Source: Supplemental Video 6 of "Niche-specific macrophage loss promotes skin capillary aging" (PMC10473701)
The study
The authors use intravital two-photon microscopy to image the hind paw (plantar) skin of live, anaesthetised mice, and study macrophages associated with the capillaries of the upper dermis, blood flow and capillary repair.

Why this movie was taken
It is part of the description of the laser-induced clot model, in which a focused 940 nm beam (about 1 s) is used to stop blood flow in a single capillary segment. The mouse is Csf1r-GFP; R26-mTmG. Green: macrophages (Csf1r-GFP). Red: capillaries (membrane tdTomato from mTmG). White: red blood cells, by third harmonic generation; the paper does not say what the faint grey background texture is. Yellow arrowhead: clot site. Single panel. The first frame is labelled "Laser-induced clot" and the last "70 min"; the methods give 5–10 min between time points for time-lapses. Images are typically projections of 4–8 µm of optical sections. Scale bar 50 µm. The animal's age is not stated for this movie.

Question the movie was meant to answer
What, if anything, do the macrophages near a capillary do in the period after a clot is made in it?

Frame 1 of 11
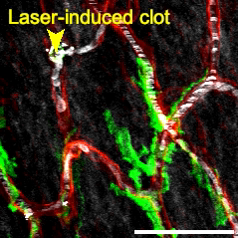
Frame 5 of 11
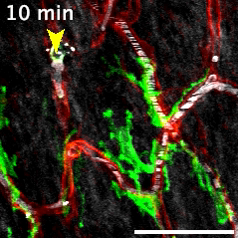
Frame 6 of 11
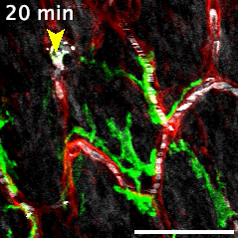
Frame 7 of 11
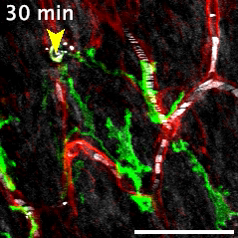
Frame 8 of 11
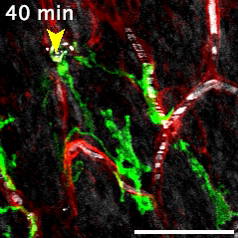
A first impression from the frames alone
Perfused capillaries lose macrophage contact while arms go to the clot. Two responding cells lose contact with healthy vessels. The neighbouring cell's opposite spur is gone by frame 9 and its covered length shrinks. The interstitial cell's cover along the vertical limb, extensive in frame 1, has almost gone by frame 11, yet that limb still carries red cells. If membrane and actin are limited, one clot could temporarily leave several perfused segments unattended. Since the study links macrophages with capillary repair, this hidden cost could matter if a second injury followed. The trade-off is inference.

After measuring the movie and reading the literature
Macrophages reaching a clot uncover nearby flowing capillaries
In one recording, in the hour after a skin capillary was clotted, nearby macrophages sent arms to the clot and pulled back from three of six measured neighbouring capillary stretches that still carried blood, leaving two of them bare; whether the clot caused this is not tested.

What could not be tested comes first: only one movie shows a clot, there is no sham spot and no full volume, and the paper's one other clot image at about an hour (Extended Data Fig. 5b) shows neighbouring macrophages still on their vessels. So this is a well-measured event in one field, not a rule.

After the clot, nearby macrophages reach toward it. The first reader noticed the other half: cells also leave healthy vessels. That is real. Of six neighbouring capillary segments, three lost macrophage cover over 70 min: upper-right 28 to 0 µm, vertical limb 29.5 to 0.5 µm, striped 36.5 to 20.5 µm. One held, one gained 10.5 µm, and one could not be scored because its vessel left the slab. Focus does not explain the three losses: where cover went, the vessel wall stayed as bright and red cells remained. Figure 2e shows the same field, apparently in a different projection, with the same two capillaries bare at one hour.

Is it more than ordinary movement? In two uninjured movies, none of 12 contacts lost more than 9 µm in 50 min; the upper-right and vertical segments lost 28 and 22 µm. The striped segment lost only 7.5 µm by 50 min, within the uninjured range, and exceeds the worst uninjured 70-min window of 8.9 µm only by 70 min. The uninjured movies come from other mice, one with another reporter. The clot is therefore the likely, but inferred, cause.

The proposed mechanism, limited membrane or actin, is not shown. The interstitial arm and the loss on the vertical limb coincide, but polarised cells normally retract away from their leading edge (established knowledge). The striped-capillary cell kept shrinking after its arm arrived, and a lower cell body shrank without an arm I could assign to it. The gain on the loop shows that cover partly moved rather than vanished. No cost is shown: the uncovered segments carried red cells through 70 min, and the vertical limb still did on Day 2 while showing no green.

The passages and clot figures I read report and plot only movement toward the clot; the loss is visible in Figure 2e without comment. The nearest opened outside paper, on capillary-associated microglia, reports process extension to a laser injury. What remains new is a measured uncovering of flowing skin capillaries beside one clot. Deciding experiment: full-volume coverage around many clots versus sham spots, then a second clot on an uncovered segment.

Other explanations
1. Focus/slab change (~8% as main cause; likely contributor at A's top and to the 'broken' arm). For: E's wall vanishes by 20 min and partly returns; grey background 13 to 8; A's arm is broken in frames 9-11 but continuous in Fig. 2e. Against: wall brightness unchanged at lost sites; monotonic tip retreat; Fig. 2e also bare.
2. Ordinary remodelling unrelated to the clot (~18%). For: one uninjured spur lost 8.9 of 11.4 µm; another contact lost 7.0 of 31.2 µm; A's first 50 min is within this range. Against: B and C exceed all 12 uninjured contacts about 2.5- to 3-fold. Limit: the uninjured movies are different mice and, for media-5, a different reporter.
3. Laser or imaging stress (~7%). For: the lower cell rounds up; no sham. Against: F holds and responding cells extend arms.
4. Limited membrane/actin forces release (the reader's mechanism): not separable from normal polarised retraction; cannot tell.

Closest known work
Nearest opened outside the source: PMC8421455 (passages). Same: capillary-associated microglia extend processes to a laser injury; some shift along or onto capillaries over 4 weeks. Different: in those passages, no measure of vessel contact lost by responding cells, and brain rather than skin.
Source: PMC10473701 / PMC12675291 (opened, passages): same clot response and field; contact loss elsewhere not reported; does report that capillaries without CAMs are more often obstructed and pruned.
Not opened: Uderhardt 2019 macrophage cloaking (seen as a citation, PMC8648768); Nimmerjahn 2005 and Davalos 2005 on microglia turning toward laser lesions and withdrawing far-side processes (memory only, a lead, not a test); PMC13476746 (abstract only).
Left as new: a measured loss of macrophage cover on flowing skin capillaries next to a clot, n = 1 clot.

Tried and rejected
- Arm withdrawal of cell A at 50-70 min as evidence against a membrane budget: dropped, the arm is continuous in Fig. 2e at 1 h.
- Grey-texture correlation for z-shift: falls gradually (to ~0.8 against frame 4), gives no depth.
- Calling E uncovered: its wall leaves the slab.
- Total GFP area as a conserved budget: 1753 to 1559 µm², with cells crossing the edge; uninformative.
- First media-5 pass gave one contact 28 to 18 µm; with a narrower window and median filter its worst 50-min loss is 5.0 µm, so the earlier figure depends on the window and on one first frame.
- B at Day 2: no red-cell column where expected, but the panel is shifted and lacks a vessel channel; no claim.
- Media-3 whole-frame green counts: contaminated by display colours; replaced by per-contact measurement.
- Searches for a macrophage second-injury trade-off: nothing direct.

